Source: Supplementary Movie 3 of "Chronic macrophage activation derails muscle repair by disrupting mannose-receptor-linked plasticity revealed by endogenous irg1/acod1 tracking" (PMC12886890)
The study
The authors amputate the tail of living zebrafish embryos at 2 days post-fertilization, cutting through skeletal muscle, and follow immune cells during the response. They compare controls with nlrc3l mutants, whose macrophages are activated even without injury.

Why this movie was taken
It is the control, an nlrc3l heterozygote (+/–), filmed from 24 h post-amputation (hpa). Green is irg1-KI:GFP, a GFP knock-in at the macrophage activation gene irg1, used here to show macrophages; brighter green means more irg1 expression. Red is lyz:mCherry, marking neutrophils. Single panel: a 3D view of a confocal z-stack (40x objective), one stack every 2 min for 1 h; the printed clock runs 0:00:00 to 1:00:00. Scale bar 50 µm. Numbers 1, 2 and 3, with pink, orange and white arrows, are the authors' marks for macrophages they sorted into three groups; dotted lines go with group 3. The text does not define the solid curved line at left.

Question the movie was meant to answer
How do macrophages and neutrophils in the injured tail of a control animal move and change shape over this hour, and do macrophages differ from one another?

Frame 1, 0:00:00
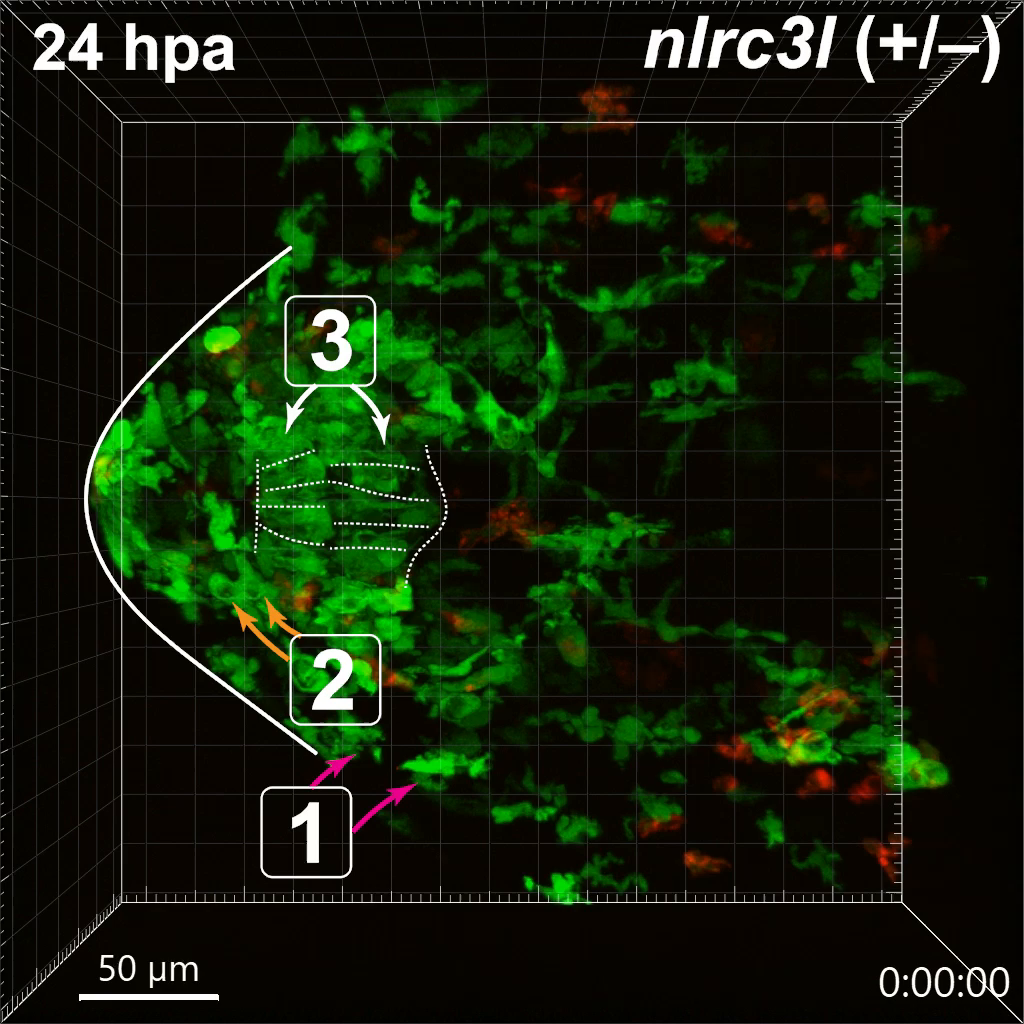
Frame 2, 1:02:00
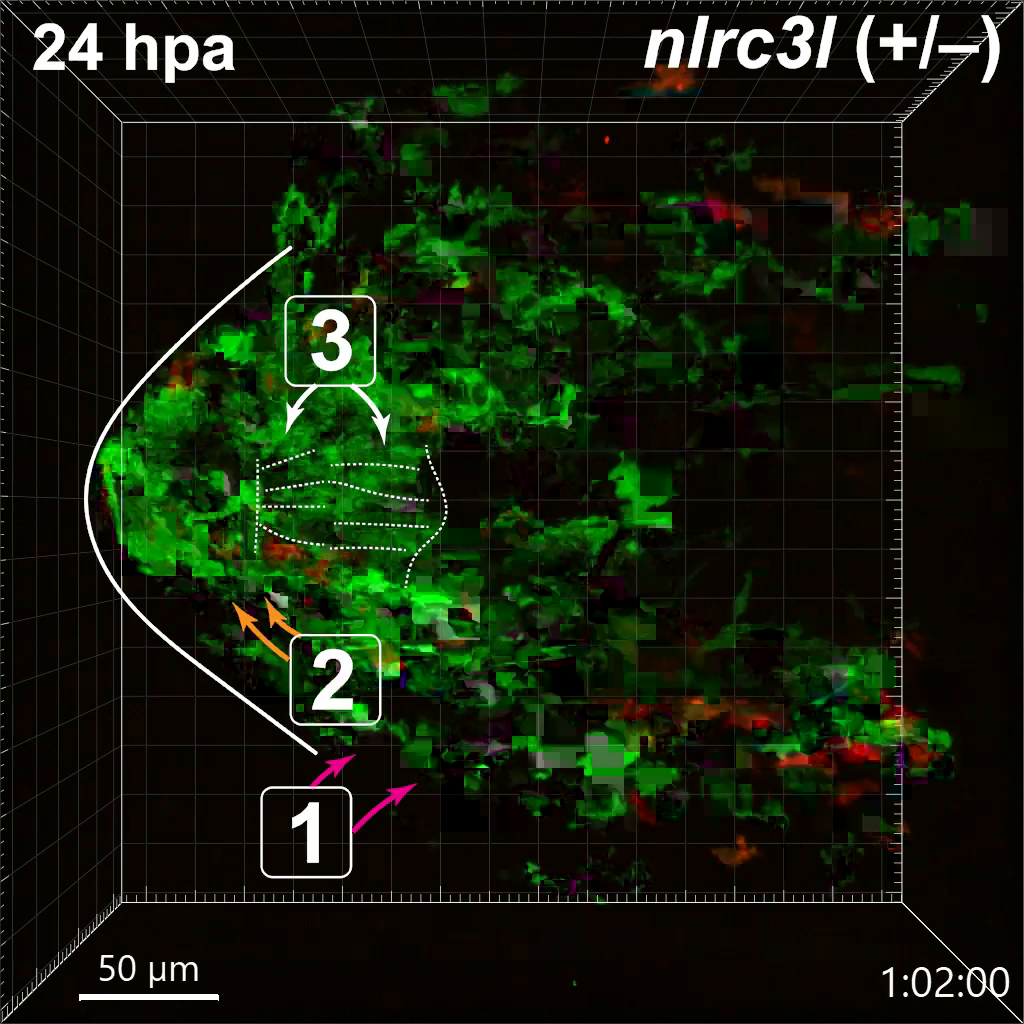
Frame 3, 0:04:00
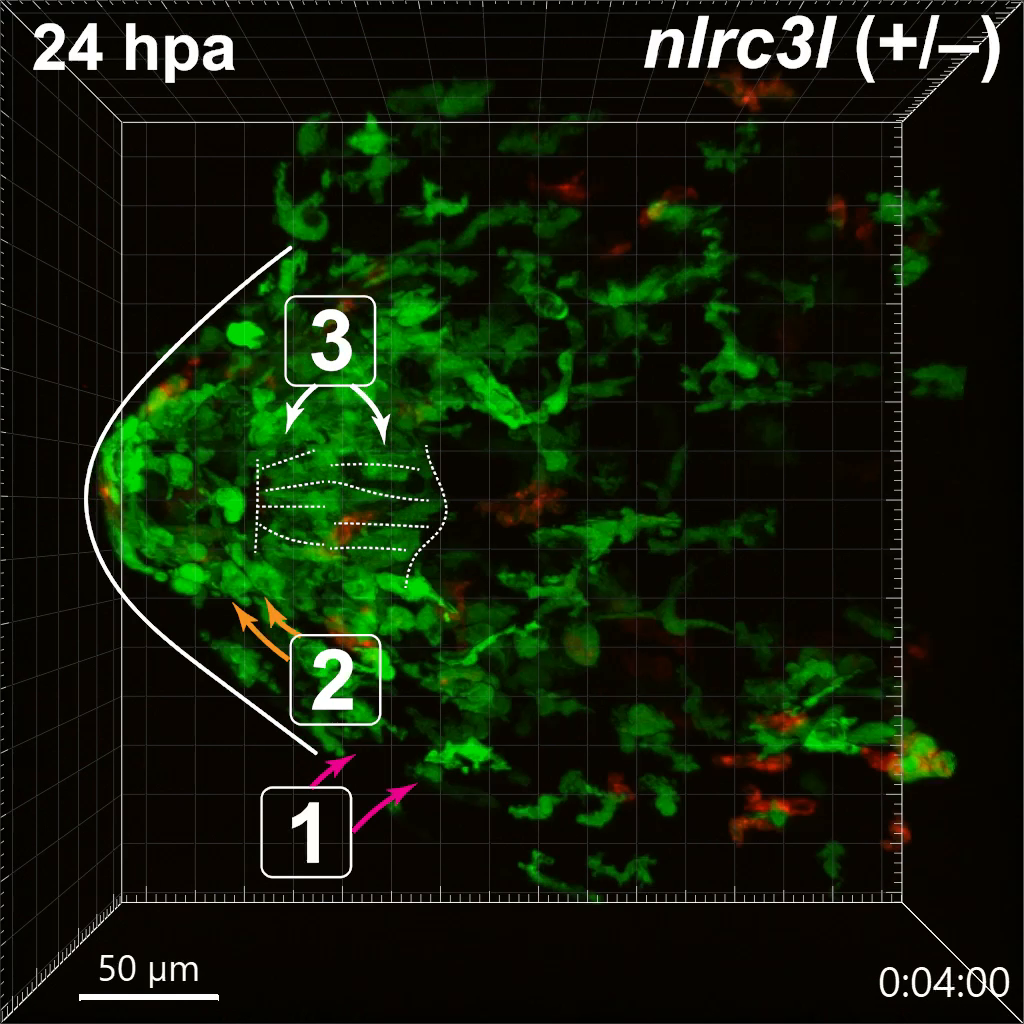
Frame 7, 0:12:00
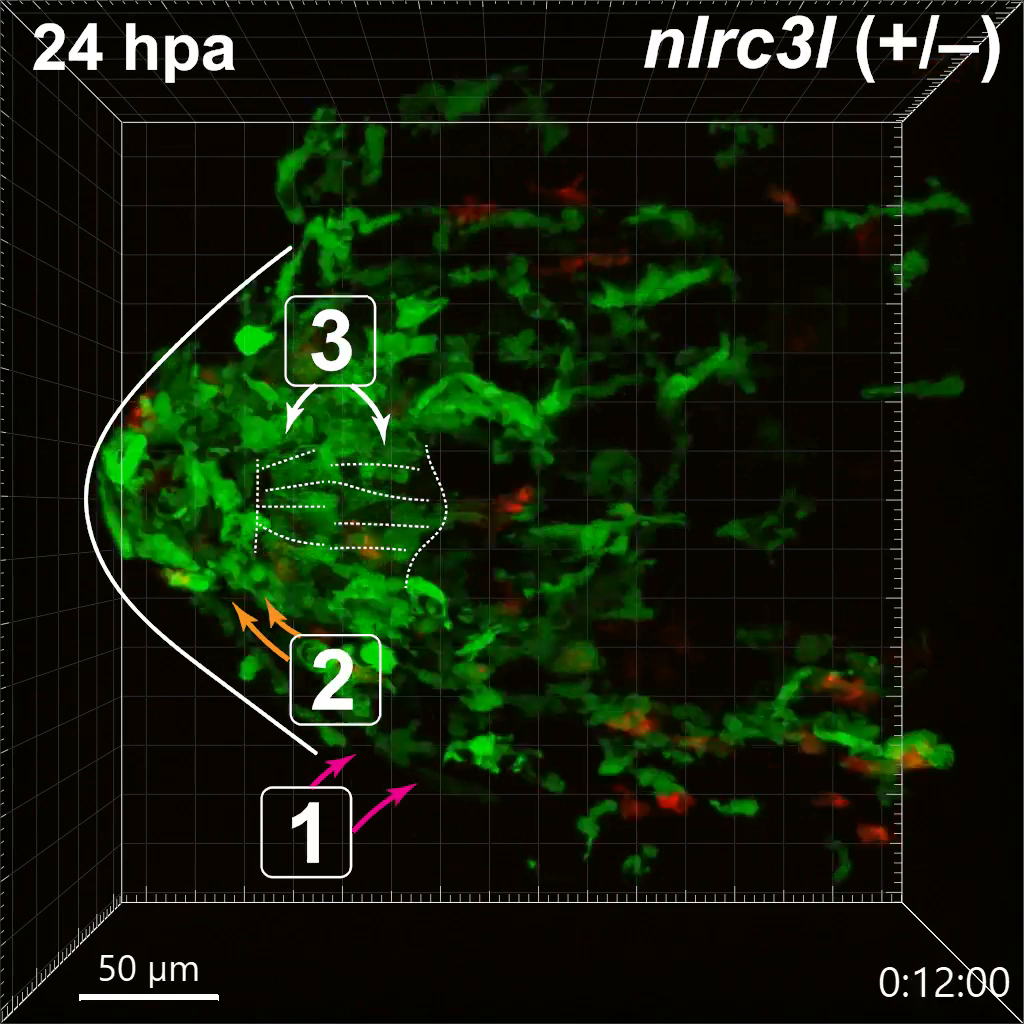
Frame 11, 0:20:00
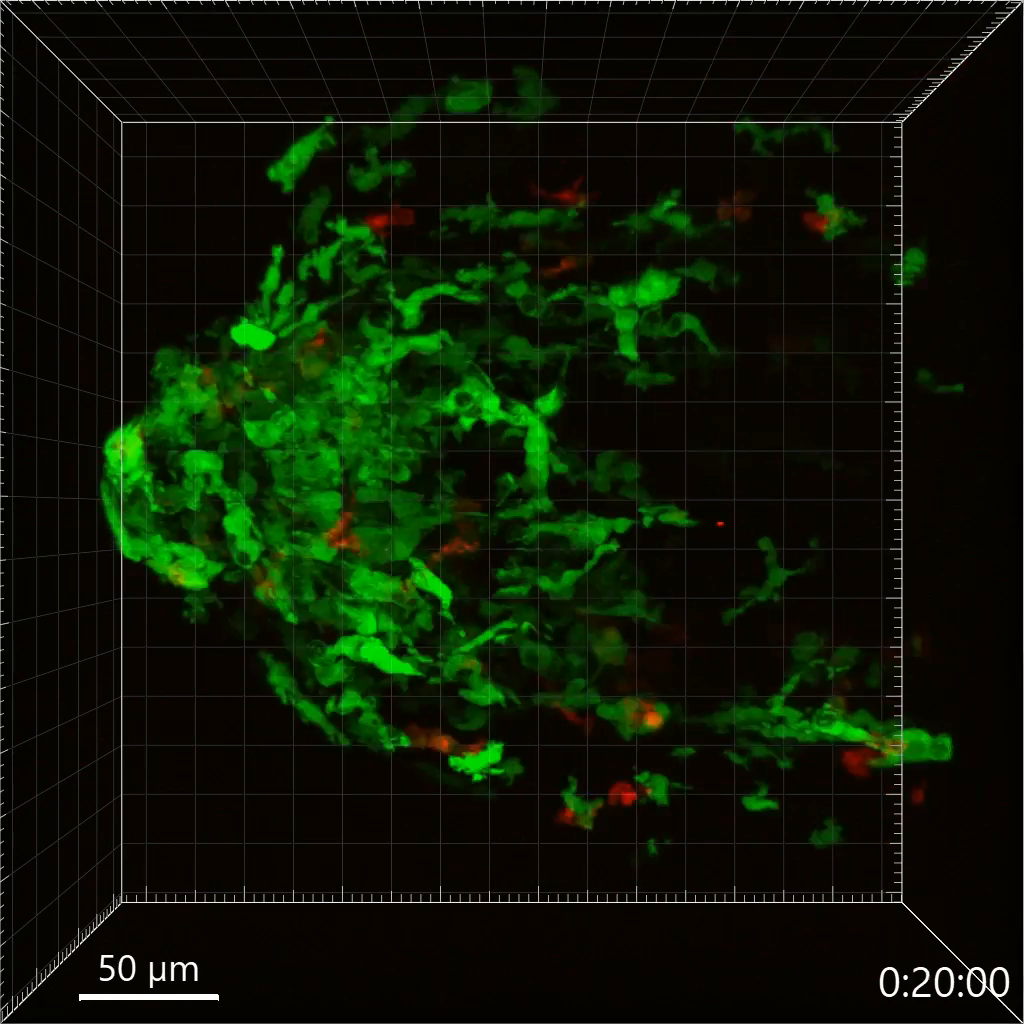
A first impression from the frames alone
Broad macrophages form stacked, row-like bands that keep their layout for an hour while neighbours and neutrophils move. Seen: broad, relatively dim irg1-positive cells sit broadside in roughly parallel bands. The bands are outlined at the start and clear again from 0:52 to 1:00, with the same trunkward edge. Cells around them crawl or reshape, and lyz signal crosses the region in projection (0:56-1:00). Known: wound macrophages are usually described as separate amoeboid cells. Inference: these cells may be moulded to or wrapped around fibre remnants, filling the space left by dead fibres, or joined in an epithelioid sheet. Each would be a tissue-like macrophage state rather than a passing one. The bands need not contain the same individuals throughout.

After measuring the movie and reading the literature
Stationary macrophages lie along damaged muscle fibres
In this cut zebrafish tail some macrophages lie in broad rows in the stump; the source paper already names, measures and images such cells as slow macrophages wrapped around muscle fibres, and our counts do not show that the rows stay fixed more than other parts of the stump.

After the zebrafish tail is cut through muscle, macrophages gather at the stump. The first reader saw broad, dim macrophages in row-like bands that seemed to keep their layout for an hour.

The part that fails comes first. The lasting layout is not supported by counting. After I removed the static grid drawn by the rendering software, 1 of 27 bands in the region was still in place 40 minutes later, no more than at displaced positions (0.04). An earlier count of 3 of 28 was partly grid lines. The count is strict and misses grey bands that can be seen by eye, so it does not disprove persistence. Fine texture stays above chance at 20 minutes (0.26), but so do the tip (0.40) and the mutant stump core, which lacks these cells (0.31). There was no measurable row orientation and no constant trunkward edge. Neutrophil crossing is overlap in projection.

What is seen is narrower: broad, dim, roughly parallel blocks in this one animal, early and late in the hour, with brighter cells coming and going over them.

Their nature is already given by the source paper. The authors drew the dotted lines around these cells and call them subtype 3, 'muscle-encasing': largely stationary, columnar, aligned with fibres and encircling myocytes. They measured eight such cells as slow and large and show them singly. In other, fixed animals, single optical sections with muscle stain show macrophages outlining one fibre and lying in stripes between fibres. That favours the reader's 'wrapped around fibre remnants' option. Wrapping itself is not visible in this movie, which has no muscle label; equating the two populations is inference.

Rows are not seen in the mutant, but no second control movie at 24 hours is supplied, so repetition cannot be tested; the paper states all four controls had these cells. One of the paper's own results is weaker than its wording: the loss of encasing cells after mrc1b knockdown is not significant (p=0.196).

Two options remain untested. Cells could fill emptied fibre sleeves; gaps left by clearing are mentioned, and macrophages inside preserved sheaths are known in human muscle. A fused or epithelioid sheet is unlikely because separate cells are seen.

Verdict: partly confirmed, best explained as the authors' encasing macrophages (about 80%), and already in the paper.

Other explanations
(1) Macrophages filling empty sleeves of dead fibres, about 0.10. For: macrophages clear myocytes 'leaving gaps behind'; macrophages inside preserved fibre basement membrane in human muscle. Against: actin remains inside or beside the cells in single slices. Test needed, laminin label: not available. (2) Rows mainly a projection of unrelated cells at different depths, plus render grid lines, about 0.08. For: band count at chance, no orientation signal, grid lines produced two of three apparent persistent bands. Against: aligned cells in single slices and separate rendered columns. (3) Epithelioid or fused sheet, about 0.02. Against: separate cells. Test needed, junction or membrane label: not available.

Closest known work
PMC12886890 (source, opened): same cells and same movie, reported as stationary, columnar, fibre-aligned, muscle-encasing. Nothing is left as new except untested sleeve or sheet ideas. PMC5688812 (opened, passages): macrophages within preserved basement membrane of injured human fibres; fixed tissue. PMC11947996 (opened, passages): zebrafish macrophages engulf a dead muscle cell, often two or more per cell; not stationary encasing. PMC8713984 (opened, interview): cites Ratnayake 2021, macrophages as a transient muscle stem cell niche; original not opened. PMC11581056 (abstract only): synapse-like macrophage contacts on fibres.

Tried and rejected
Persistent kymograph bands as proof of residency: rejected, 1 of 27 after removing grid lines against a null of 0.04; the earlier 3 of 28 was partly grid. Box correlation as proof: other dense regions and the mutant core are equal or higher. Gradient anisotropy: no row signal, 0.05±0.06. Trunkward edge: unstable. Colour mask of Movie 4 red surfaces: touched the mask limits, not used. Neutrophil passage: projected overlap only.

